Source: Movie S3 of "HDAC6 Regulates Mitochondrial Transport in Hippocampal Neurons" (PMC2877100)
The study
The authors use time-lapse fluorescence microscopy of cultured rat hippocampal neurons to test whether the cytoplasmic deacetylase HDAC6, whose major substrate is tubulin, has a role in mitochondrial transport in axons. Drugs are added to the cultures and the mitochondria are followed before and after.

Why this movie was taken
It is the last of three one-hour recordings (before, first hour after, second hour after) around addition of tubacin (20 µM), a specific HDAC6 inhibitor. This one is captioned as the second hour after addition. Mitochondria are labelled with MitoTurboRFP, delivered by lentivirus (red); nothing else is labelled. Single-panel view, widefield fluorescence, 63× oil objective, 37°C. One frame every 10 s, 360 frames; the printed clock (h:min:s) runs from 01:00:01 to 01:59:51. The paper does not say whether the clock's zero is the moment of drug addition. The paper says a segment of axon was imaged; direction toward the cell body is not given. No scale bar.

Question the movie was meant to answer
How do the labelled mitochondria behave during the second hour in tubacin: which move or stay still, in which directions, how far and how fast?

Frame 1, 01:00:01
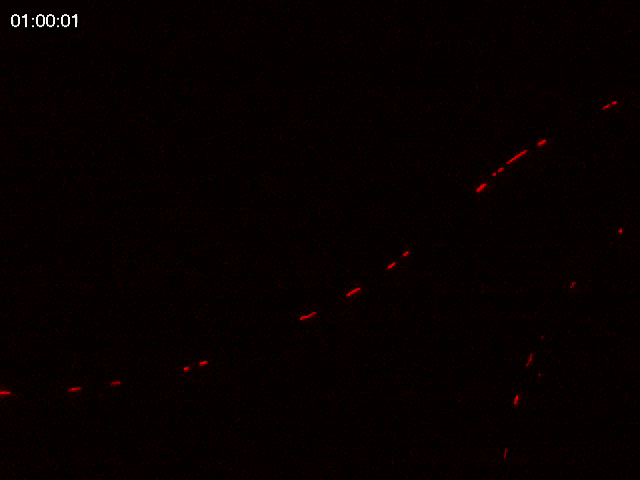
The axon supplies itself with ATP and calcium buffering by spreading mitochondria along its length, and MitoTurboRFP shows only these organelles; the axon and its microtubules are inferred from their alignment. About fifteen mitochondria lie in single file along one long process, mostly short rods separated by much longer empty stretches, with a tighter group around one elongated mitochondrion. A second, sparser row of fainter ones probably marks another neurite, perhaps slightly out of focus.

In axons generally, microtubules point their plus ends away from the soma; kinesin-1, coupled through Miro and Milton/TRAK, carries mitochondria outward, and dynein–dynactin carries them back. Many stay parked, held by anchors such as syntaphilin, and others alternate between runs and pauses. HDAC6 removes acetyl groups from α-tubulin, and in other work acetylated microtubules bind and recruit kinesin-1 and dynein better. Tubacin should therefore raise acetylation and might favour movement, although HDAC6 has other substrates and neither acetylation nor motors are visible here.

At the start of this second hour the mitochondria are discrete and aligned with the process, with no sign of swelling or gross fragmentation. One frame cannot separate parked from travelling mitochondria, and without the soma's position, directions cannot yet be called anterograde or retrograde.

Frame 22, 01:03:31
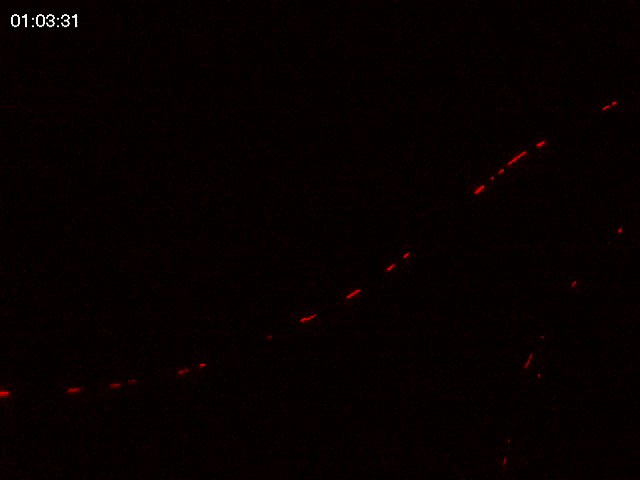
Motors are carrying a few small mitochondria through an axon in which most of the others stay parked. About a dozen in the main row keep their places, probably anchored. One small, faint mitochondrion appears beyond the far pair at 01:00:39 and travels one way past the elongated one, the tight group and the middle rods, reaching the long empty stretch by 01:03:31. It is briefly hidden in the tight group, but its steady pace supports continuity. If the parked rods are 1–2 µm long, it averages about 0.2–0.4 µm/s, in the usual motor-driven range, and so sustained a run suggests one motor type dominates.

Farther along, another mitochondrion leaves the far member of a parked pair, slides over its neighbour by about 01:02:01, pauses, then moves on the same way more slowly. Here a contact ends in passage. In the second neurite, a brighter mitochondrion slides past a parked one and leaves the field by about 01:01:31, so transport works there too.

Both motile and parked pools exist in tubacin; whether the drug changed their balance needs the earlier recordings.

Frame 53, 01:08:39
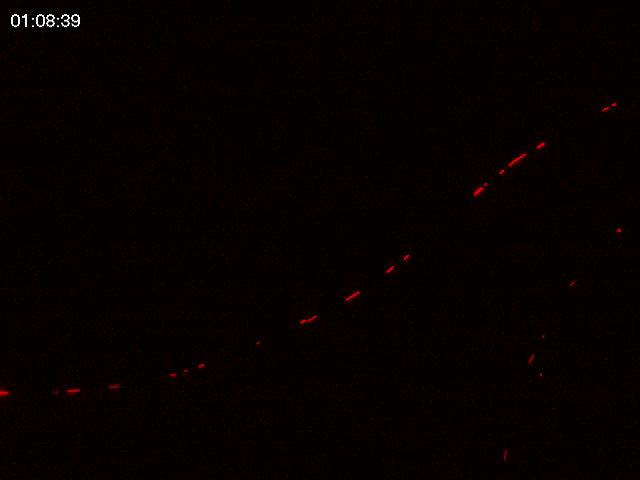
Axonal transport now runs both ways along the main process. The earlier traveller reaches the row's end by about 01:04:41, and a second faint mitochondrion repeats the trip faster: it lies beyond the elongated one at 01:04:19, among the middle rods at 01:05:19 and in the empty stretch by 01:05:51, at roughly 0.3–0.7 µm/s (rods again taken as 1–2 µm). The same motor type probably drives both. Against them, a small mitochondrion emerges between two parked neighbours by 01:07:01, passes the next and reaches the empty stretch by 01:08:39. At 0.05–0.1 µm/s averaged, it probably alternates runs with pauses. Opposed traffic implies that kinesin and dynein both work in tubacin, though which serves which direction remains unknown.

Near the row's end, a paired mitochondrion resolves into two that creep apart; fission or separation of touching neighbours would look alike.

The second neurite also carries both directions. One small mitochondrion runs most of its visible length by 01:05:01, then pauses beside a parked one; oppositely, a piece leaves a longer mitochondrion and reaches a parked one around 01:07:01, probably docking or pausing. A third moves along a separate, converging line, so two processes may meet here.

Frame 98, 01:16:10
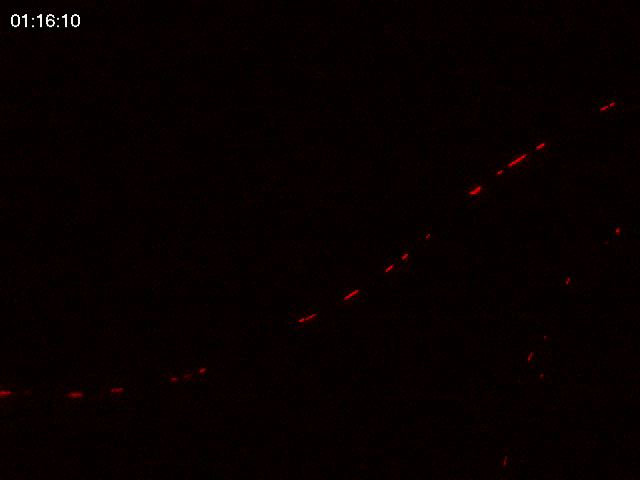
Small mitochondria are alternating between runs and pauses while the larger rods stay parked. The mitochondrion last seen crossing the empty stretch creeps at first, then moves about five times faster, passing the first middle rod by 01:11:09 and the middle pair by 01:12:31, probably as motor engagement changes. It emerges into the gap before the tight group, advances until 01:13:20, drifts back about two rod lengths toward the pair by 01:15:02, then forward again by 01:16:10. Repeated reversal suggests opposing motors, or repeated detachment, on one cargo.

In the tight group, another small mitochondrion slips past a parked rod by 01:10:01, holds beside it until about 01:12:31, then slides back onto it.

Near the row's end, a faint one runs toward the middle, reaches a small parked rod by 01:09:51, reverses and is back near the end by about 01:12:31. Thus three organelles reverse in this interval, in different parts of one axon.

A faint mitochondrion also enters beyond the far pair, passes it and creeps toward the elongated one, but is lost beside that one's neighbour. The second neurite shows only small shifts.

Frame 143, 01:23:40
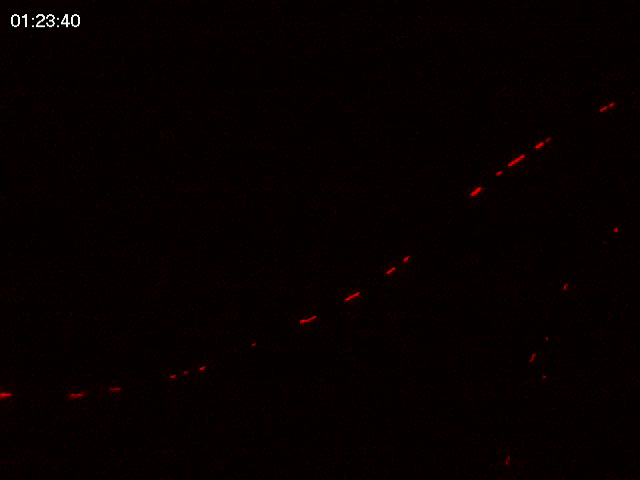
One small mitochondrion switches from pausing to a sustained run, then appears to reverse. The organelle that was shuttling between the middle pair and the tight group reaches the group's near edge by 01:17:20 and probably passes the elongated mitochondrion by 01:18:40, at about 0.1 µm/s (rods again assumed 1–2 µm), although its passage among the neighbours is inferred. It slows beyond the next rod, reaches its farthest point around 01:20:40, then creeps back until it touches that rod. Opposing motors could produce this return, and contact could be capture or simple overlap.

Two fainter mitochondria converge on the middle from opposite sides. One leaves the tight group at about 01:18:40 and creeps past the middle pair to the second middle rod by 01:23:20, averaging about 0.05–0.1 µm/s. The other comes from the row's end, passes the small rods there and pauses in the empty stretch between 01:22:20 and 01:23:40. The larger rods remain parked, so passing traffic does not visibly dislodge them.

In the second neurite, two small mitochondria run most of the visible length one after the other, the same way, by about 01:19:00 and 01:21:20, at roughly 0.2–0.5 µm/s. Its parked mitochondria shift by less than their length.

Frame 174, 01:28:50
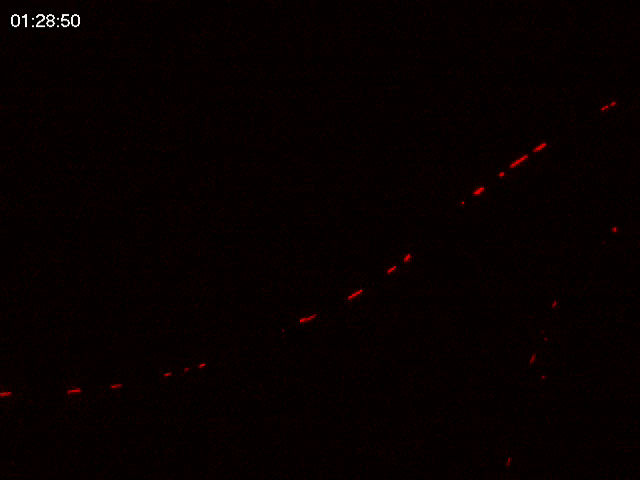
Small mitochondria travel in short bursts in both directions and pass each other while the larger rods stay parked. The one waiting in the empty stretch probably runs past the first middle rod by 01:24:32, at roughly 0.1–0.2 µm/s (rods again assumed 1–2 µm), so it moves toward the tight group. It then slows beside the next rod, slips back slightly, closes in again by 01:27:10 and is no longer distinct by 01:28:02. Opposed motors or brief detachment could explain this hesitation. The faint one coming the other way slips off the second middle rod, probably meets it between the two rods around 01:24:32, slides over the first and creeps out into the empty stretch after about 01:27:10. Its steady course favours passage over fission.

Beyond the elongated mitochondrion, the returning organelle does not stay captured: it passes its neighbouring rod by 01:24:32, lies on the far side of the elongated one by 01:25:32 and probably emerges beyond the group's near edge by 01:26:30, where it pauses. Part of that passage is hidden among neighbours.

In the second neurite, a mitochondrion starts creeping after 01:25:20, with a pause, by about its own length or more.

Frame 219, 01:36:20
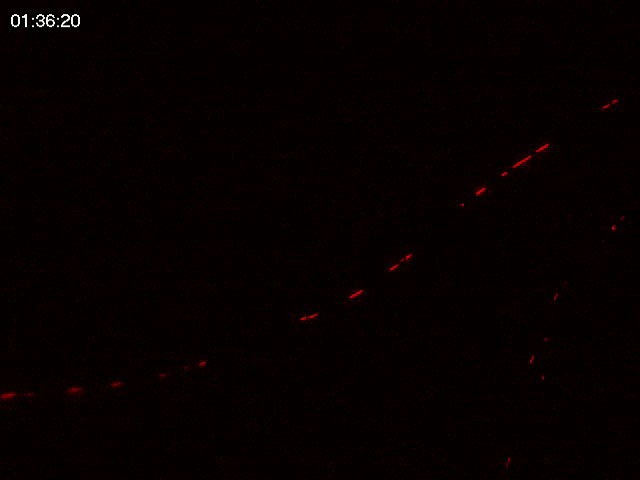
One motor type probably drives the longest fast run since the opening minutes. A small mitochondrion appears beyond the far pair at 01:31:30, is between the tight group and the middle pair at 01:32:40, in the empty stretch by 01:33:50 and near the row's far end by about 01:34:50, so it crosses the whole visible row in under four minutes. Identity is inferred from the matched pace, roughly 0.3–0.6 µm/s (rods again assumed 1–2 µm). It travels the same way as the first traveller, then stops beside a parked mitochondrion, where it remains, with small shifts, at 01:36:20.

The faint organelle that slid past the first middle rod takes the same direction at about a fifth of that pace or less, reaching the stretch's far side by 01:31:20. Speed therefore differs widely between organelles in one axon, perhaps through motor engagement or pausing.

The small mitochondrion at the tight group's near edge stays paused. Another appears within the middle pair by 01:35:02, through fission or emergence from overlap. In the second neurite, one mitochondrion darts forward two or three of its lengths at about 01:29:02 and is back by 01:29:32, a quick reversal, and a newcomer halts near a parked neighbour.

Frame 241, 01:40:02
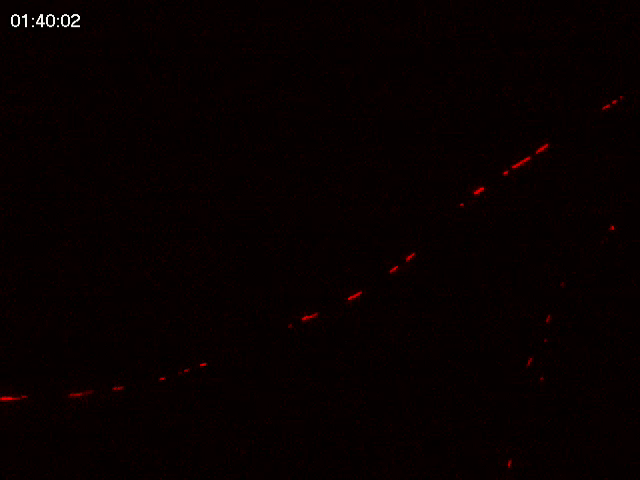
Opposed traffic shares the main axon, and one organelle probably reverses. A small mitochondrion in the empty stretch at 01:37:02 runs toward the middle rods at roughly 0.1–0.3 µm/s (rods again assumed 1–2 µm). It slows by 01:38:10 and stays beside the first rod, so its motors probably disengage or it is tethered.

The other way, faint mitochondria between the far pair and tight group at 01:37:32, among the middle rods at 01:38:50 and past the empty stretch at 01:40:02 fit one traveller at about 0.2–0.5 µm/s, though identity is inferred.

At the row's end, the organelle that stopped there, or a piece or neighbour of it, heads back more slowly. It overlaps the next rod by 01:38:50; that rod then appears extended on the far side at 01:40:02, consistent with passage, though fusion cannot be excluded.

In the second neurite, one rod runs forward by more than its length, then partly retreats. Larger rods in the main row remain parked.

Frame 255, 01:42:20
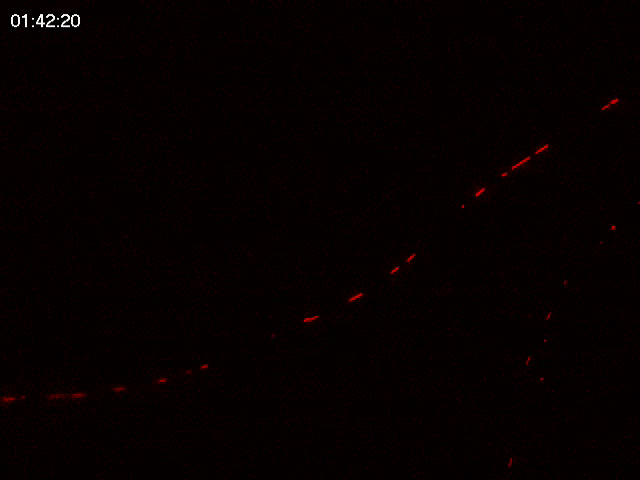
The mitochondrion that turned back near the row's end keeps moving inward along the main row, in short bursts separated by pauses. It comes free of the rod it overlapped by 01:40:20, which favours passage over lasting fusion. By 01:40:50 it overlaps the next rod, having averaged roughly 0.1 µm/s (rods again assumed 1–2 µm), and stays there until about 01:41:32. At 01:42:02 that rod extends on the far side, and at 01:42:20 the following rod looks brighter, consistent with another short run.

Behind it, another piece emerges from the first rod and moves the opposite way by 01:42:20, through fission or the end of an overlap.

The small mitochondrion beside the first middle rod backs about a rod length into the empty stretch, mostly between 01:41:10 and 01:41:32, then pauses. Its earlier stop was therefore temporary, and opposing motors could explain the reversal. The larger middle rods and the elongated mitochondrion remain parked.

In the second neurite, a small mitochondrion appears beside the parked one nearest the field edge at 01:40:12 and runs past the others, pausing over two of them, to the far end of the visible row by about 01:42:00.

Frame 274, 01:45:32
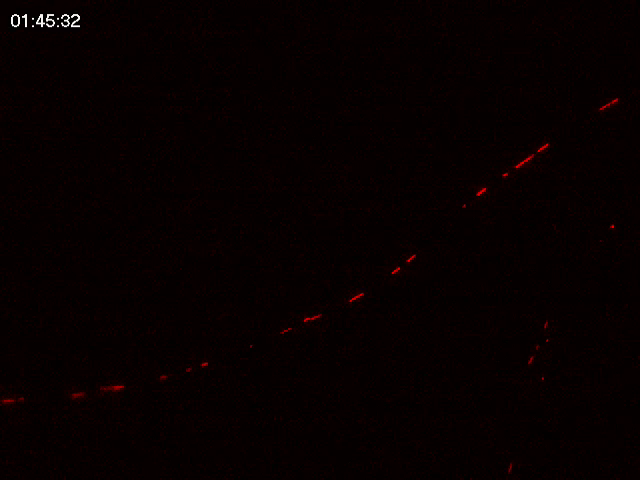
Small mitochondria travel in opposite directions along the main axon without blocking each other. The one heading inward from the row's end probably clears the last nearby parked rod by 01:43:20, pauses in the empty stretch, then passes the small organelle still backing slowly the other way by 01:44:32. It reaches the first middle rod by 01:45:02 and slips back slightly. Its bursts run at roughly 0.1–0.2 µm/s (rods again assumed 1–2 µm). Such passing suggests enough microtubule tracks for both, though tracks are unseen.

The piece that had headed toward the row's end reverses twice. It overlaps its neighbour by 01:42:50, runs inward past the next rod to another by 01:44:02, then returns at similar speed to overlap the former by 01:45:02. Parked rods reappear after these contacts, favouring overlap over lasting fusion; opposing motors probably alternate on this cargo.

In the second neurite, a small mitochondrion starts moving after 01:43:20 and apparently passes a parked rod. Larger main-row rods remain parked.

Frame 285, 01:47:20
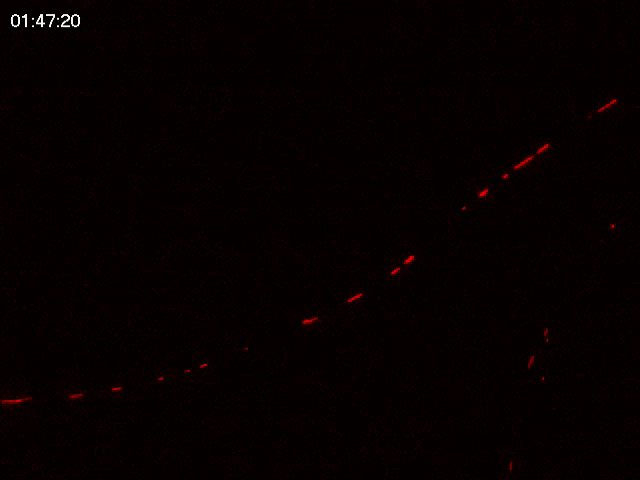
Two small mitochondria run in opposite directions along the main axon, each slipping past parked rods. The inward-heading one waits against the first middle rod until 01:46:10, then appears alone in the next gap at 01:46:20. It seems to overlap the second rod by 01:46:40, then the middle pair, whose members successively lengthen or brighten by 01:47:20. Its pace is about 0.1–0.2 µm/s (rods again assumed 1–2 µm), as if stalled motors had re-engaged. The rods look unchanged behind it, again favouring passage over lasting fusion.

The piece that had reversed twice keeps its latest direction: it leaves its neighbour, is beside the next rod by 01:46:10, and reaches the row's end by 01:46:20, briefly at perhaps 0.25–0.5 µm/s, then stops among the mitochondria there.

Beyond the elongated mitochondrion, a faint one appears at 01:46:40 and approaches the far pair, origin unseen. The small one in the empty stretch barely creeps. In the second neurite, a small mitochondrion comes to touch or overlap a parked rod.

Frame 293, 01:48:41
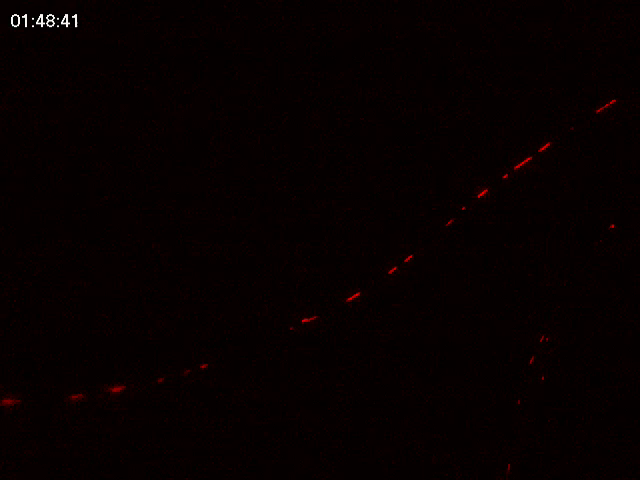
Three small mitochondria now travel the same way along the main axon, two of them after reversing or probably reversing, as if the motors that carry organelles from the row's end toward the tight group have gained control of each. The earlier inward traveller bridges the middle pair, emerges by 01:48:10 and stops just short of the tight group by 01:48:33. Both rods of the pair remain, again favouring overlap over lasting fusion.

The organelle idling in the empty stretch runs back to the first middle rod between 01:48:10 and 01:48:33, at roughly 0.1–0.3 µm/s (rods again assumed 1–2 µm). A piece leaves the long mitochondrion at the row's end by 01:47:50 and passes one rod to overlap the next by 01:48:33. It is probably the recent arrival turning back, although fission is possible and focus is soft there.

Near the far pair, the faint mitochondrion also turns and creeps back. In the second neurite, a small one leaves the rod it overlapped, moves several lengths by 01:47:50, slips back slightly and holds. The larger main-row rods stay parked.

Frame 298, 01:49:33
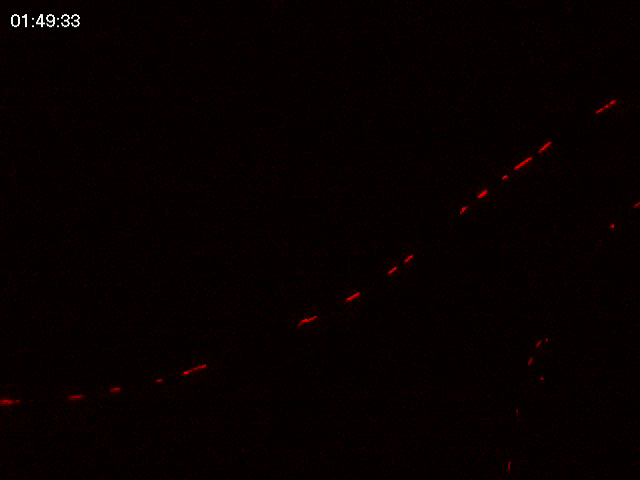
Motors carry one mitochondrion inward along the main axon in an almost continuous run, while another traveller comes to rest. The organelle overlapping a rod near the row's end separates by 01:49:03, overlaps the next small rod by 01:49:11, stretches beyond it by 01:49:21 and reaches the following two by 01:49:33, bridging them. Its pace is roughly 0.1–0.2 µm/s (rods again assumed 1–2 µm). The rods behind it remain, again favouring overlap over lasting fusion.

Ahead, the earlier inward traveller closes its last gap by 01:49:03 and merges in outline with the small mitochondrion paused at the tight group's edge. It stays there, so it may be docked or tethered; fusion is unresolved. The organelle beside the first middle rod creeps into contact with it.

The faint mitochondrion near the far pair runs toward the elongated one, then disappears beside its neighbouring rod, probably overlapping it. In the second neurite, one small mitochondrion shifts about its length and another enters the field.

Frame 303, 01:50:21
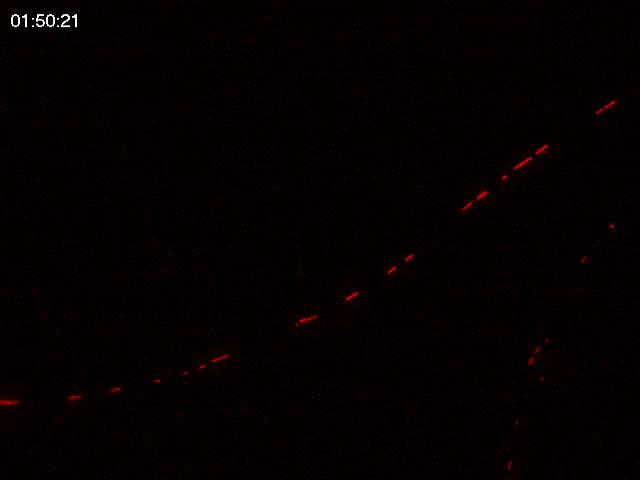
The motor-driven run along the main axon ends in a pause. The inward-moving mitochondrion pulls clear of the two small ones it was bridging and enters the empty stretch by 01:50:03, averaging about 0.05–0.1 µm/s (rods again assumed 1–2 µm). It then holds and slips back slightly by 01:50:21, so its motors probably disengage or meet opposing pull. Both small mitochondria remain behind it, which supports passage rather than lasting fusion. Once free, the traveller is about as long as many parked rods, so size alone does not decide which organelles move; "piece" undersold it in earlier notes.

In the second neurite, the newcomer overlaps a parked mitochondrion by 01:49:51, emerges beyond it by 01:50:03, hesitates, then runs on at an overall 0.1–0.2 µm/s. Another creeps by about its own length.

The merged outline at the tight group's edge extends toward its neighbour. The rod beside the elongated mitochondrion also shifts toward it, perhaps because the hidden faint traveller is sliding along. The larger middle rods stay parked.

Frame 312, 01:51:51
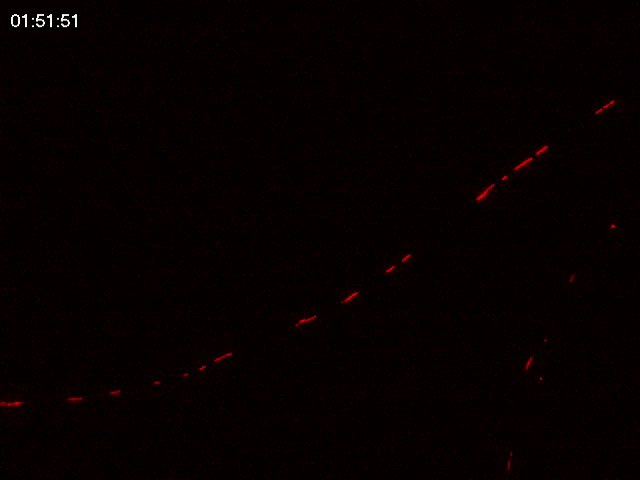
Motors restart the mitochondrion that had seemed docked at the tight group's edge. Its merged outline slides onto the neighbouring rod, overlaps it by 01:51:03, then extends beyond it by 01:51:51, at only a few hundredths of a µm/s (rods again assumed 1–2 µm). Nothing remains at its old position, so the earlier traveller and the small one it met probably moved together, tethered or fused; separate departures are possible. The earlier docking was therefore temporary.

A faint mitochondrion runs the opposite way into the middle pair by about 01:51:03 and reappears beyond it, just short of the second middle rod, by 01:51:31, at roughly 0.1–0.2 µm/s overall. The traveller at the empty stretch slips back onto the nearest small rod by 01:50:41, then comes free again by 01:51:41, consistent with opposing motors.

In the second neurite, three mitochondria move the same way: one runs, then pauses from 01:50:41; two others reach and overlap rods ahead. The larger middle rods stay parked.

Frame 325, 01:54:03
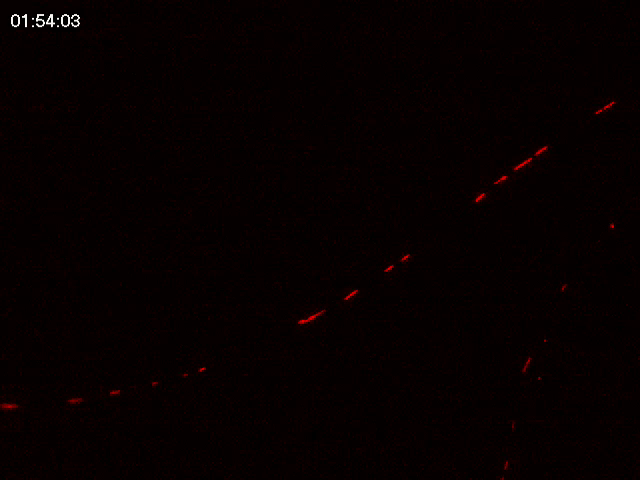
The mitochondrion waiting at the empty stretch resumes its motor-driven run, in bursts. It crosses much of the stretch between 01:52:11 and 01:52:33 at roughly 0.1–0.2 µm/s (rods again assumed 1–2 µm), nearly stalls until 01:53:03, then closes on the first middle rod. It overlaps that rod by 01:53:41, and the combined outline extends beyond it at 01:54:03, so the traveller is probably sliding past, though fusion remains possible.

The faint mitochondrion coming from the middle pair meets it head-on: it lies between the traveller and the first middle rod at 01:52:21, is behind the traveller by 01:53:03 and among the small parked rods by 01:53:21. Identity is inferred, but the sequence fits one organelle passing the other at about 0.1–0.3 µm/s, before it is lost, probably by overlap.

In the tight group, the slow traveller clears the near rod, which stays behind, and overlaps the next small mitochondrion by 01:54:03. This again favours passage over fusion with that rod.

In the second neurite, one mitochondrion creeps about its own length, mostly by 01:53:03. Another enters at the field edge by about 01:53:21, passes the parked one there and lies between neighbours by 01:54:03, moving against that neurite's other recent traffic.

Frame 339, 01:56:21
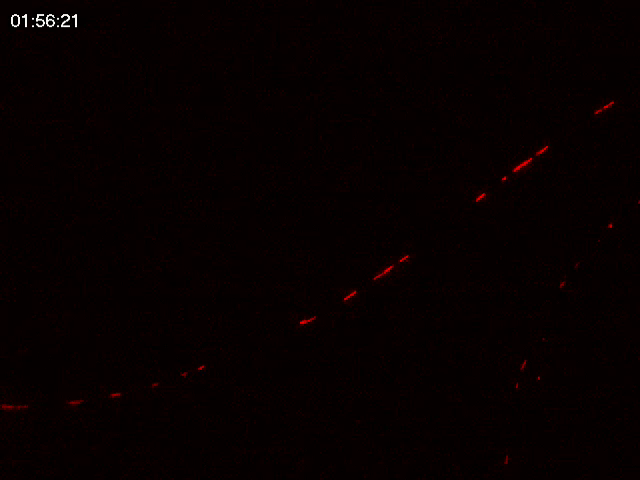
Motors carry the inward-moving mitochondrion along the main axon in two runs separated by a stop. It slides off the first middle rod by 01:54:21, when it is briefly alone in the gap, and overlaps the second rod from about 01:54:51 to 01:55:33. By 01:56:03 it reaches the middle pair, averaging about 0.1 µm/s while running (rods again assumed 1–2 µm), then slows. Both rods remain behind, so overlap, not lasting fusion, explains these contacts.

In the tight group, the slow traveller leaves the small mitochondrion behind and merges in outline with the elongated one by 01:54:51. That one stays about a quarter brighter through 01:56:21, as if it carried the extra organelle; docking, overlap and fusion are not distinguishable.

In the second neurite, the newcomer from the field edge passes the rod, a small neighbour and the next parked mitochondrion by 01:56:21, at roughly 0.1–0.2 µm/s. The other way, a mitochondrion emerges from the rod by 01:56:21; that rod had looked longer since one slid onto it minutes earlier, so a long overlap probably ends here. At the main row's end, a piece begins to extend inward by 01:56:03.

